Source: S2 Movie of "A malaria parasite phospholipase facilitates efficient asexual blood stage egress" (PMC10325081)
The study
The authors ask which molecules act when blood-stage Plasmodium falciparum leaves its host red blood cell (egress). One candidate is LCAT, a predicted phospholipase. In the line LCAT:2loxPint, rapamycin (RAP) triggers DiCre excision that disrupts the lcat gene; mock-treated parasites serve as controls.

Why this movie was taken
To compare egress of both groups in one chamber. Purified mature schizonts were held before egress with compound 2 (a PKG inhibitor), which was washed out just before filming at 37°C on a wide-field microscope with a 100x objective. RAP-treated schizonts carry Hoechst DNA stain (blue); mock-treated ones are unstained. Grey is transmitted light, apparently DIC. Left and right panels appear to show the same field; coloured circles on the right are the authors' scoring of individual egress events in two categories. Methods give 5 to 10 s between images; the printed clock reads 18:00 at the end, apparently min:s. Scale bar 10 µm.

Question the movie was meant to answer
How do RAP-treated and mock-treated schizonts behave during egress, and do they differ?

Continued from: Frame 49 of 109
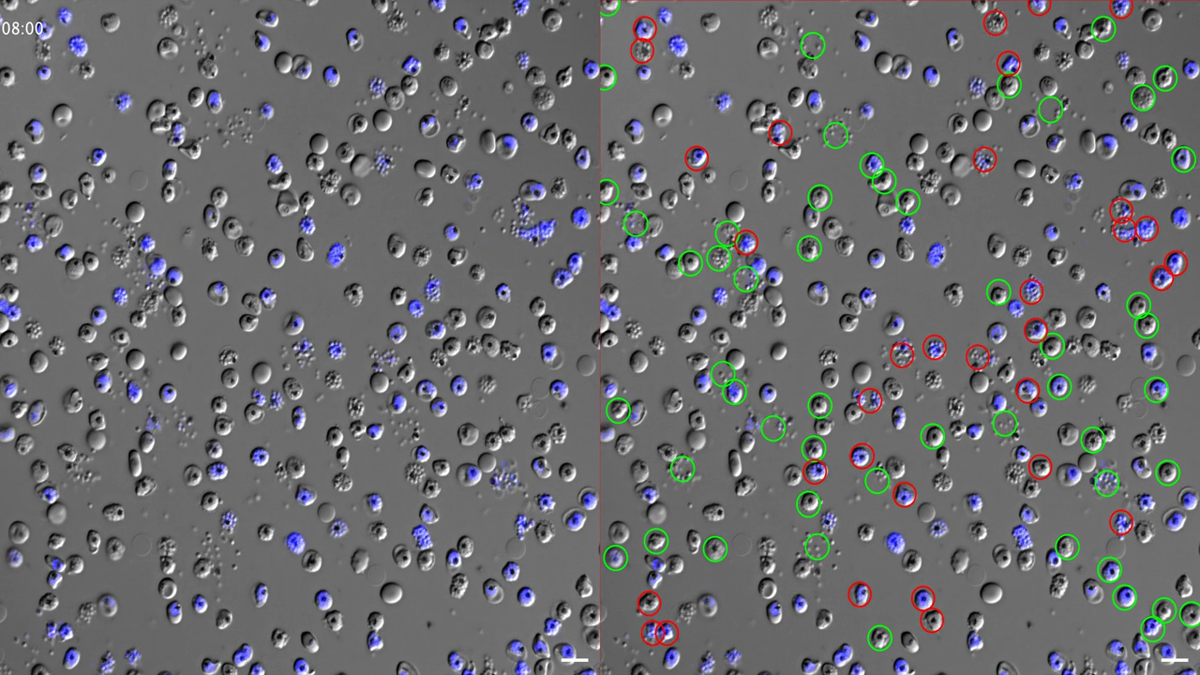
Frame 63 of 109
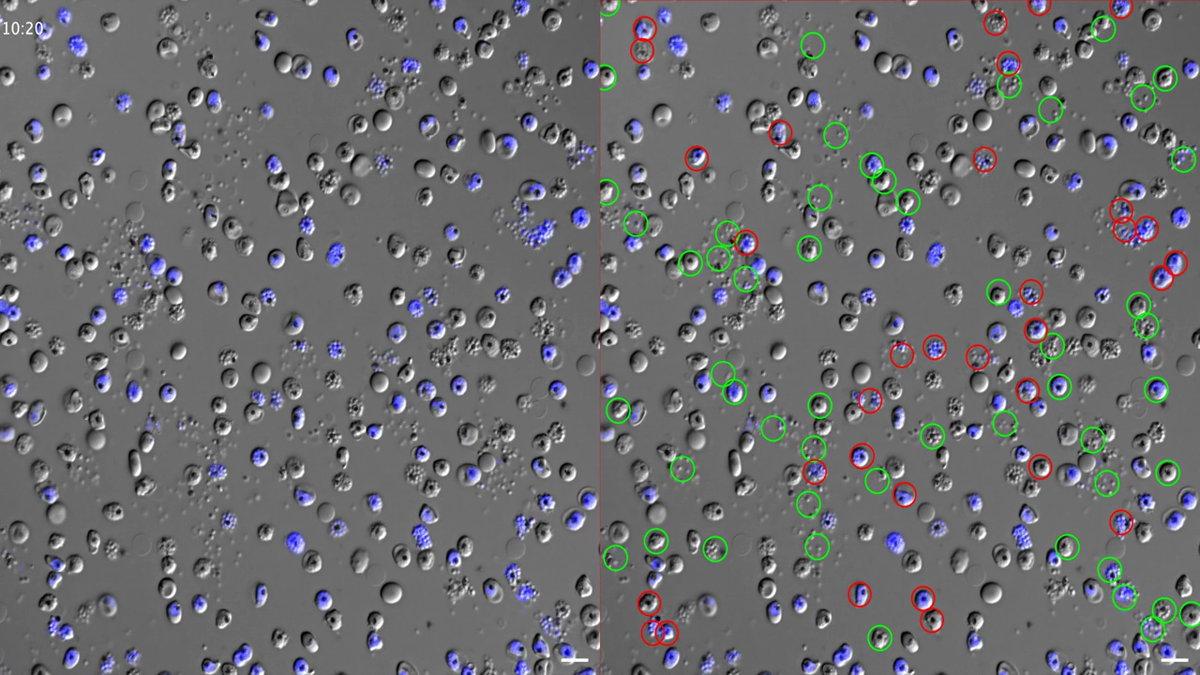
A second, larger wave of egress runs through both groups over these 140 s. Eight marked controls open. About half leave nearly empty sites, while others, opening at about 08:10, 09:50 and 10:00, keep loose groups, so dispersal varies in controls as well. A control that had held grouped merozoites since 06:40 scatters at about 08:30. Another shows distinct merozoites by about 09:20 but keeps them grouped through 10:20, probably with its PVM gone and its host membrane still closed.

At least five stained schizonts scored with most controls also open. One at the edge of the field opens at about 09:00 and spreads. Another resolves at 09:30 and scatters by 10:00. Three neighbours become open or loosening groups by 10:20, one of them opening only at 10:10. LCAT is therefore not strictly required for dispersal.

In the mostly mutant category, a schizont that had been a compact rosette since 05:20 widens at about 08:10, nearly three minutes later, with merozoites now outside its old outline. Its host membrane probably gave way only then, so a mutant rosette may be a long pause before rupture. Another compact stained schizont becomes a cluster at 10:10, and the dense arc remains packed over four minutes after rupture. The group that opened at 07:20 has shed many merozoites around a small stained core. Persistent membrane still fits, unproven.

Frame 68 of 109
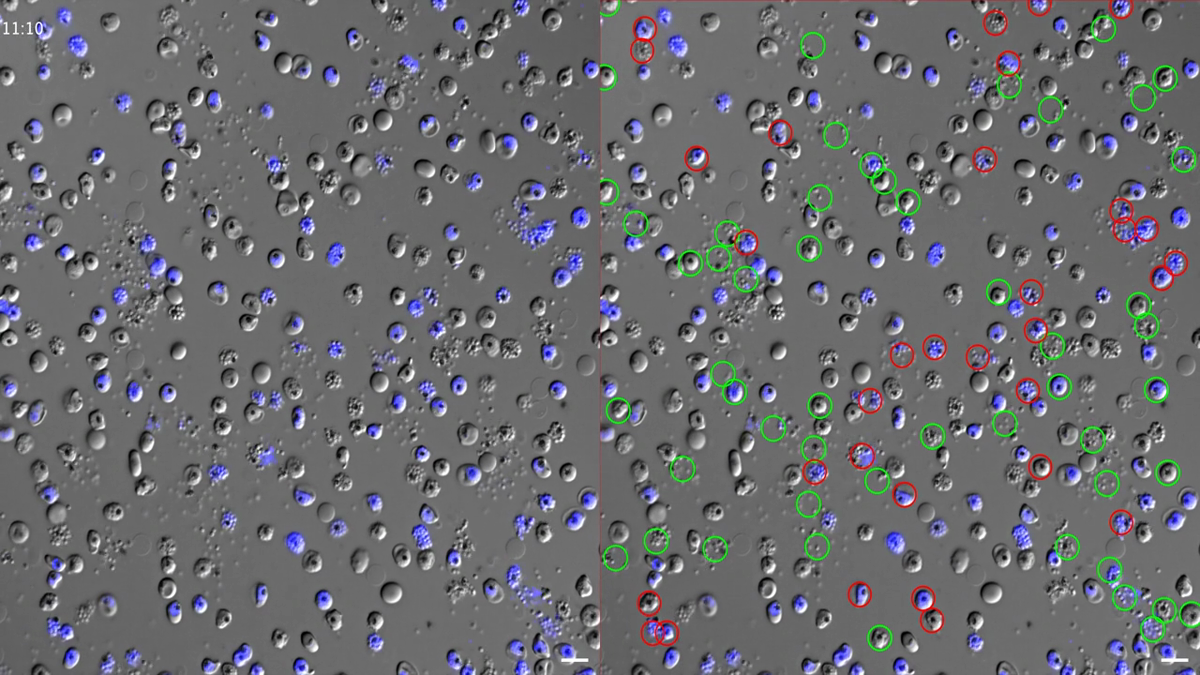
Egress continues in both groups, and what follows still separates most mutants from controls. In the mostly mutant category, one compact RAP-treated schizont opens into merozoites at about 10:40 and remains a clump through 11:10. A diffuse Hoechst patch beside it is the fluorescence image from 10:40, laid over merozoites that have since moved, so it is not a sign of leaked DNA. Three more stained schizonts there resolve into rosettes or clusters at about 10:30, 10:50 and 11:00 without scattering, and a rosette already present spreads unevenly from 10:40 but keeps a dense part.

Among controls, one grouped rosette has scattered by about 11:00, showing that resolved merozoites can wait and then leave normally, probably when the host membrane finally breaks. Another opens at about 11:00 into a loosening group. A third resolves at 10:30 and spreads only into a loose cluster, so not every control clears its site.

Retention is still not universal among mutants. Of two neighbouring stained schizonts scored with most controls, one spreads widely while the other stays a tight group, and a third stained cell in that category opens at 11:00 and is already loosening. Redundant lipases or leftover LCAT could explain this variation, but both are guesses.

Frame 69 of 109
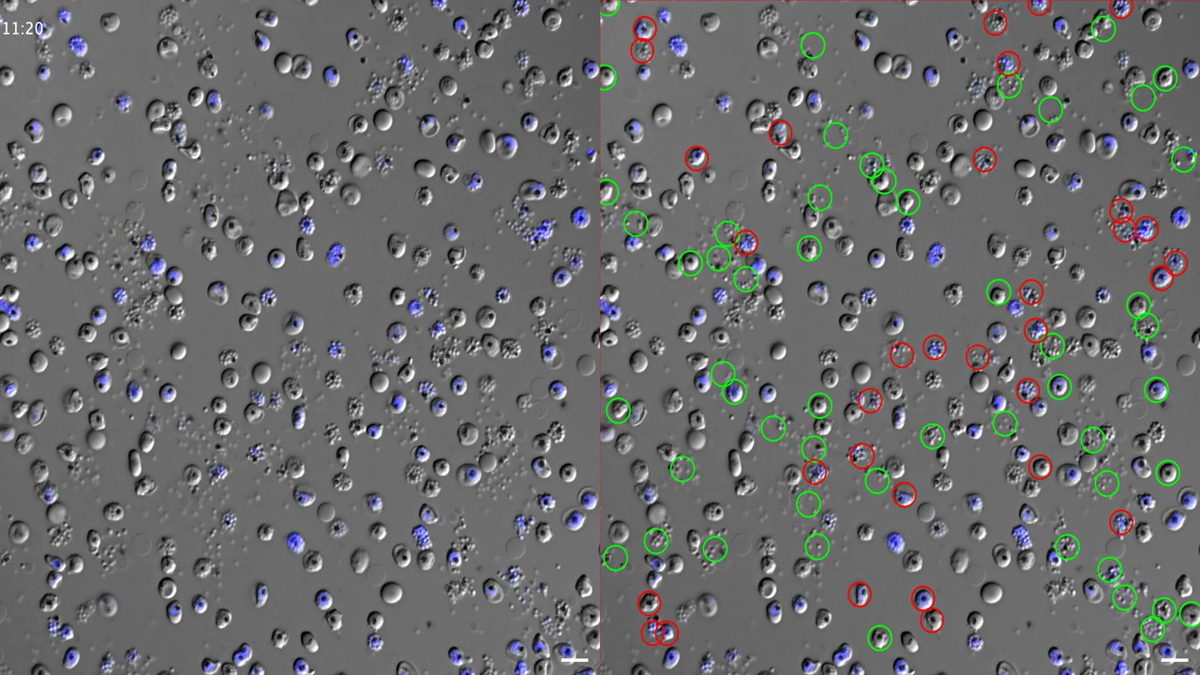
The schizonts take no clear new step to rupture here: no compact marked cell in either group plainly opens over these 10 s, and the existing modes of release continue. In the pair of stained schizonts scored with most controls, the grouped member begins to slacken while the other is already scattered; a control group also loosens a little. The RAP-treated clumps, including the long-lived dense arc and the one that opened at about 10:40, keep their merozoites together, so retention continues in these mutants.

Hoechst now lies on the clustered merozoites themselves because the fluorescence image has been refreshed, and no stained haze remains beside them. Nothing here therefore suggests that these merozoites were damaged.

Hoechst again dims across many cells at once, including intact ones, so this says nothing about DNA loss, and some clusters that now look unstained are still mutants.

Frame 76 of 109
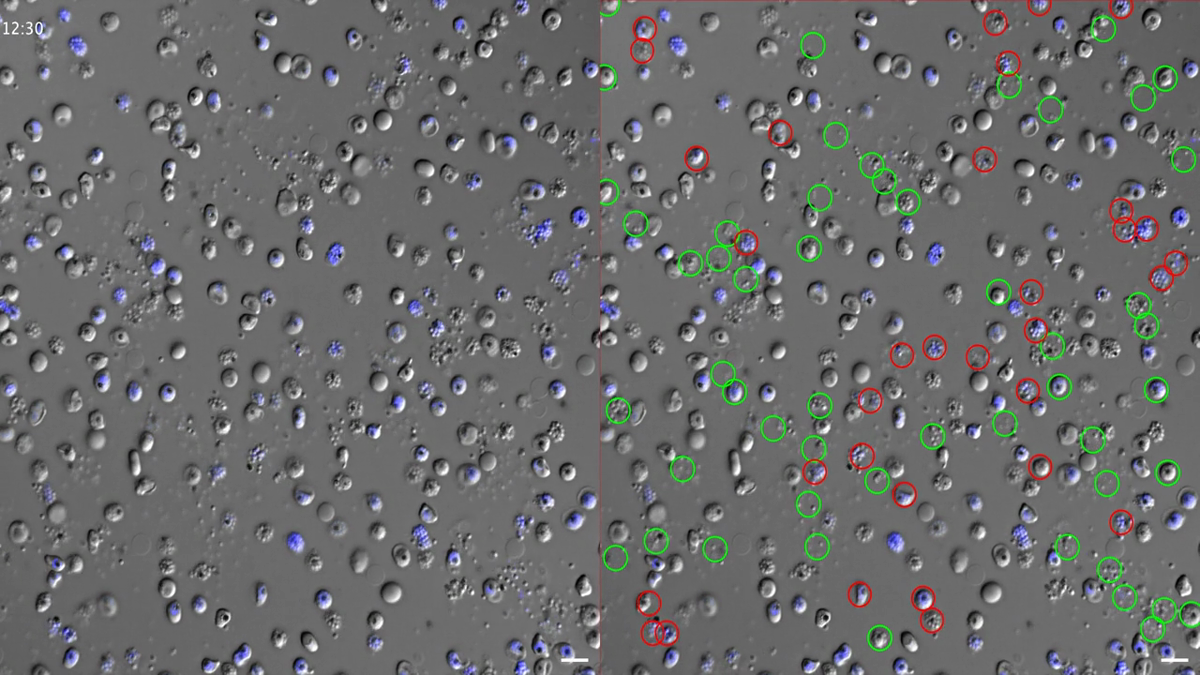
A late wave of egress passes through the controls, while rupture and dispersal remain separable in the mutants. At least six marked controls change from compact cells to visible merozoites between 12:00 and 12:30, and most are still grouped at the end; one, beside a scattered mutant, is already breaking up. These probably span PVM breakdown and the start of host-membrane opening. An unstained cell in the mostly mutant category does the same at 12:10. The rounding and paling seen in some just before fits the normal approach to PVM rupture.

One RAP-treated schizont in the mostly mutant category stays compact until 12:20, then is a cluster of Hoechst-stained merozoites at 12:30, too recent to call retained. An unmarked stained cell offers a longer view: it becomes a cluster by about 11:30 and still holds together a minute later. The dense arc also remains a group.

The grouped member of the stained pair scored with most controls, already slackening at 11:20, loosens further and is scattered by about 12:00. Its restraint therefore gave way, again showing that lost LCAT can delay dispersal without always stopping it. Focus softens toward 12:30, so faint free merozoites are probably undercounted.

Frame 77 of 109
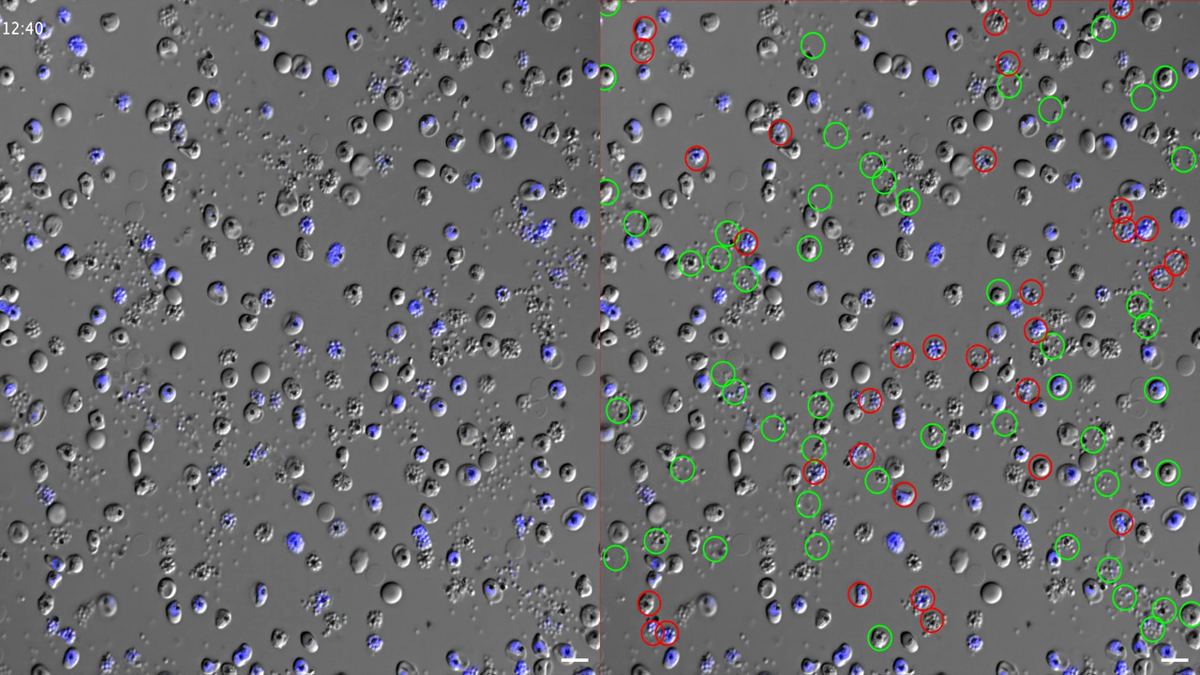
The clearest new egress is a RAP-treated schizont scored with most controls. It is a compact Hoechst-stained body at 12:30 and a loose scatter of faintly stained merozoites at 12:40, so rupture and dispersal both fit within 10 s without LCAT. Two controls that had turned pale and mottled, one of them at the edge of the field, now show separate merozoites around their haemozoin, probably as their host membranes give way. In the mostly mutant category, a stained schizont that was compact at 12:30 becomes a clump reaching beyond its old outline, so its host membrane has probably opened too, but it is too recent to call retained.

The many free merozoites that appear elsewhere do not mean a burst of egress, because the focus sharpens across the whole field. They lie mostly around older release sites, so some sites I called nearly empty probably still held merozoites out of focus. The apparent loosening of several older groups is uncertain for the same reason. Even in sharper focus, the dense arc and several stained rosettes remain packed, which strengthens the case that their merozoites are truly held together.

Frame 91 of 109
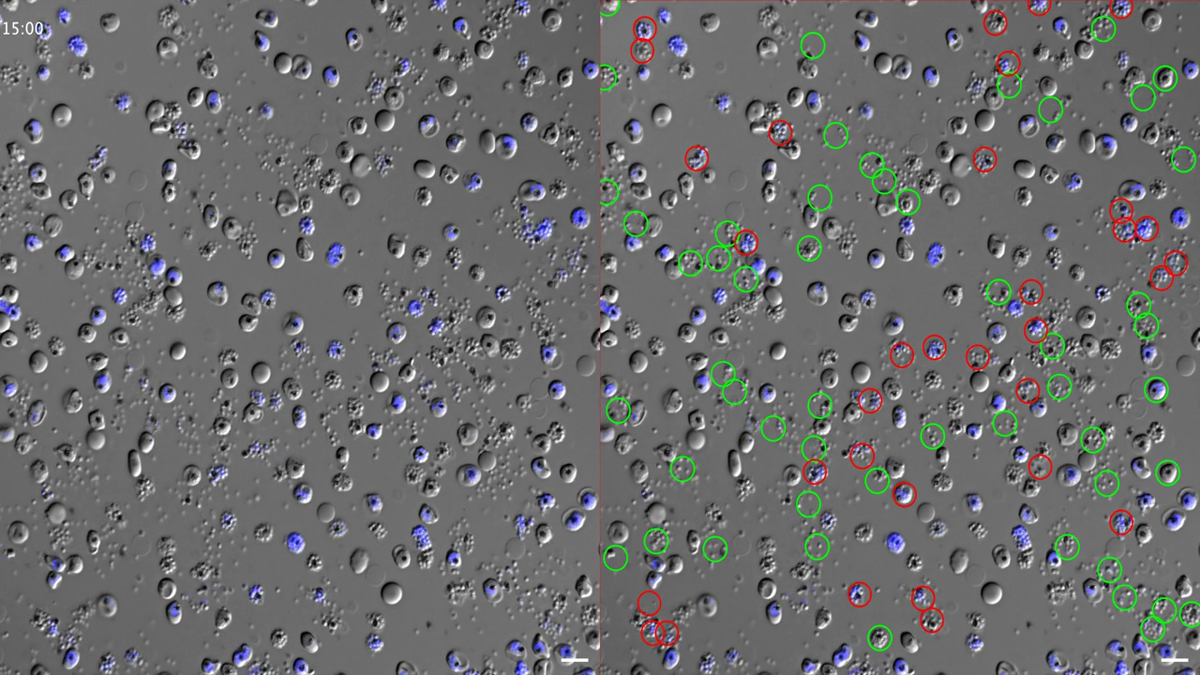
The late starters in both groups now finish egress, and the mutants still vary. A RAP-treated schizont scored with most controls, compact at 12:40, opens into a cluster at 12:50 and has scattered by about 13:20. An unmarked stained schizont bursts and scatters at about 14:30. Several controls open or disperse. One at the edge of the field resolves into merozoites at about 13:10 and holds them for about a minute before they spread, and two others, grouped from about 13:40 and 14:10, still hold theirs at 15:00. This again fits the PVM giving way well before the host membrane.

In the mostly mutant category, stained schizonts open into clusters at about 13:00, 13:20, 13:40, 14:20 and 14:40, and the first is still gathered two minutes later. The dense arc stays packed about nine minutes after rupture, so its tether is lasting and time alone has not released it.

Two cells in that category leave their sites, but as groups. Neither carries Hoechst. One opens at 13:30 and moves off as strings of attached merozoites; the other becomes a cluster at about 14:40 and shifts away whole. Both therefore still fit a mark for clumped release. Some marked schizonts of both groups remain compact, perhaps not yet mature enough to respond.

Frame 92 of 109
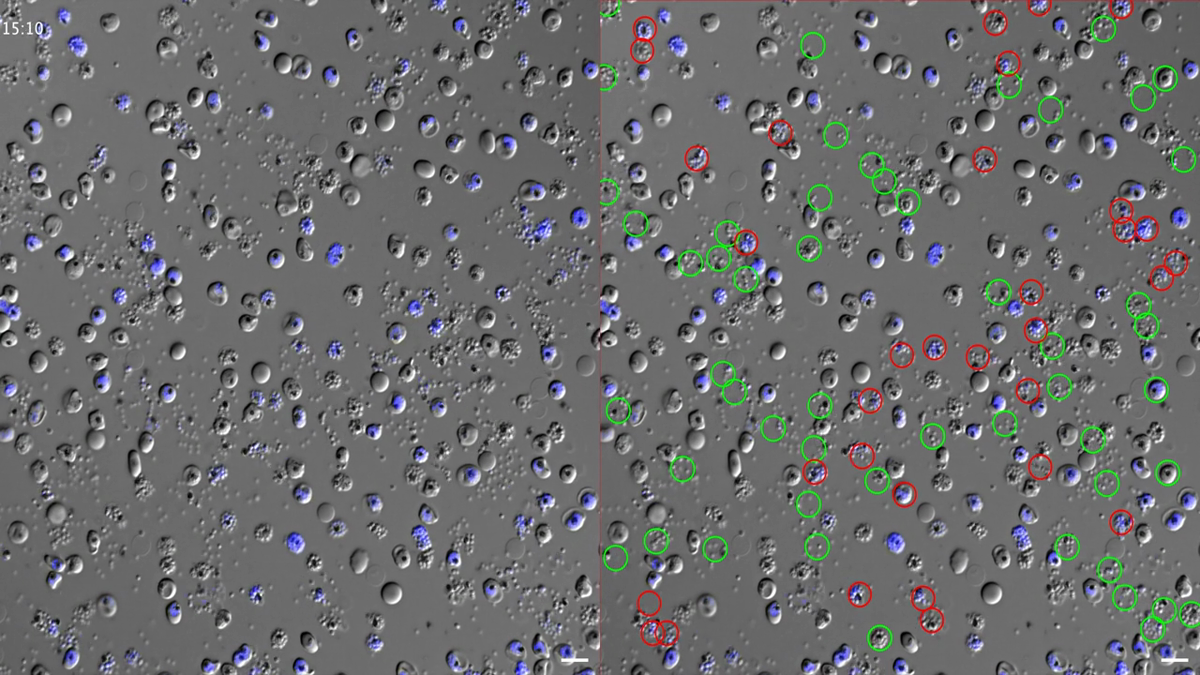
No schizont in either group makes a clear new step to rupture over these 10 s, so the late population is pausing between individual egress events. The marked schizonts that were still compact, both stained and unstained, stay that way. Each cell probably runs on its own timing after compound 2 washout rather than responding to its neighbours' release.

What persists is the mutants' retention. Several Hoechst-stained rosettes keep nearly the same arrangement of merozoites, and an elongated, already loosened mutant clump still holds its core with only a few merozoites around it. Free merozoites nearby shift slightly, so the surrounding medium does not hold everything in place. The clustered ones must be restrained locally: by a host membrane that has not opened, in the tightest rosettes, by leftover membrane, or by adhesion to each other or the residual body. Transmitted light still cannot say which, and 10 s of stability adds little beyond the minutes already seen.

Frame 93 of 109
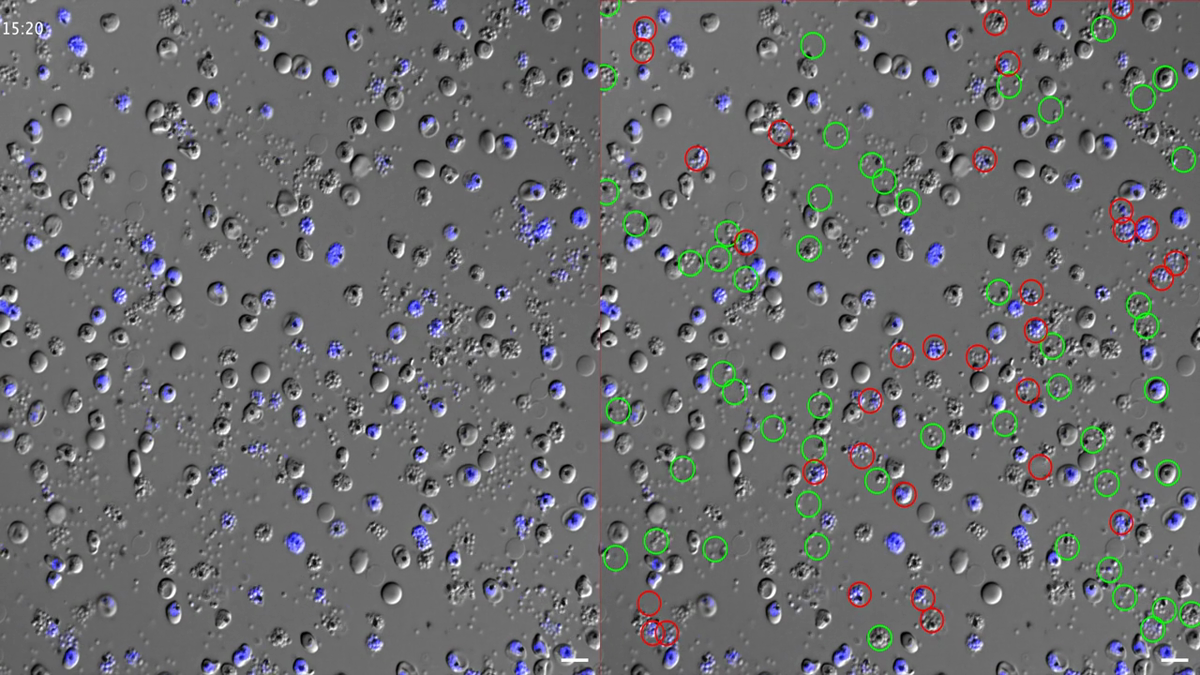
The clearest event is a RAP-treated schizont bursting. An unmarked, Hoechst-stained cell, compact with a visible rim at 15:10, is by 15:20 a loose spray of merozoites reaching well beyond its old outline. PVM and host-membrane rupture and the first dispersal therefore fit within one interval without LCAT, and because this cell carries no mark, the scoring leaves out some well-dispersing mutants.

An unstained control near the edge of the field also moves forward: its merozoites, already distinct within a rounded outline, spill into a wider, irregular group. Its host membrane has probably just opened, though the merozoites have not scattered and the break itself is not resolved.

The dense arc and the tight Hoechst-stained rosettes stay packed, while free merozoites between them shift and regroup slightly. This again fits local restraint of the retained merozoites, by membrane or adhesion.

Hoechst shifts or brightens on a few already loose groups without matching movement of the cells, because a new fluorescence image has come in.

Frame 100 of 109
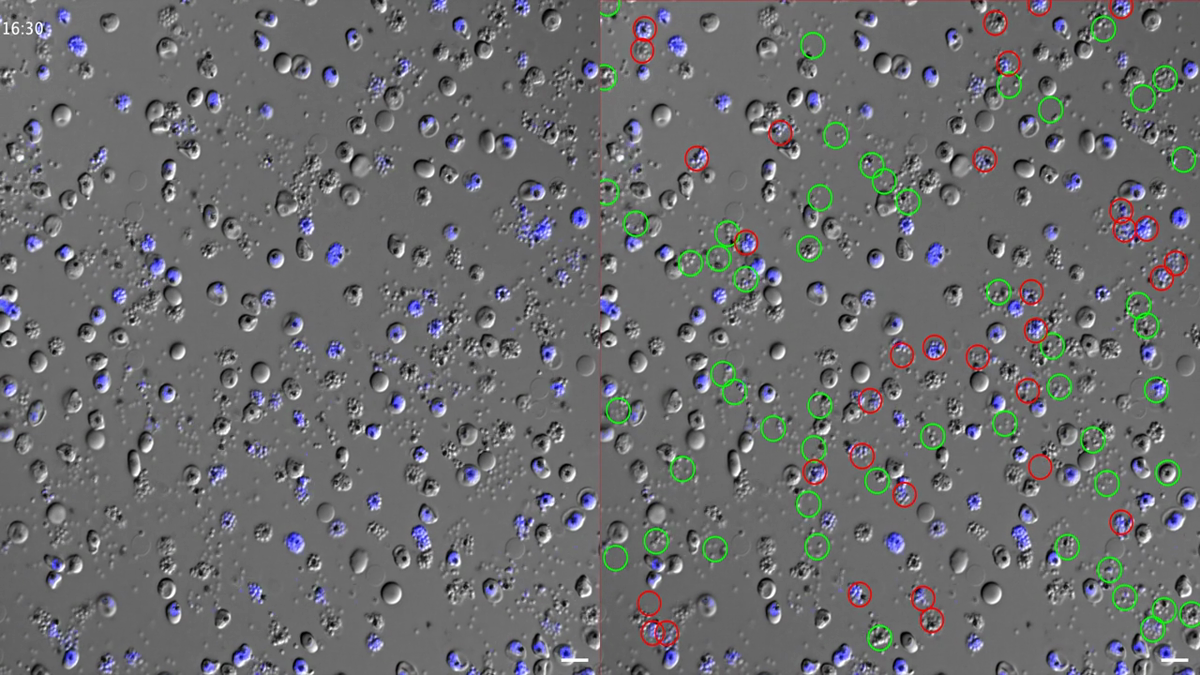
Three of the last compact marked schizonts now open, and the two mutants among them again differ in scoring. A RAP-treated schizont in the mostly mutant category was still compact at 15:50. By 16:00 it is an elongated clump of Hoechst-stained merozoites, part of it within a faint curved outline that may be a membrane remnant, and it remains gathered at 16:30; rupture has probably happened while separation lags. Another stained schizont, scored with most controls, keeps its host-cell rim until 16:20 and by 16:30 is an open group of merozoites that has not yet scattered. An unstained control opens at 15:30 and its merozoites are spreading by 16:30.

Two further cells show that waiting and failing are different things. A control that had held grouped merozoites since about 12:20 releases them at about 16:10, after nearly four minutes. An unmarked stained schizont instead goes from compact to dispersing at 15:30.

The dense mutant arc stays packed, more than ten minutes after rupture, so its tether does not simply decay with time. One marked control is still compact, showing that late timing is not specific to the mutants.

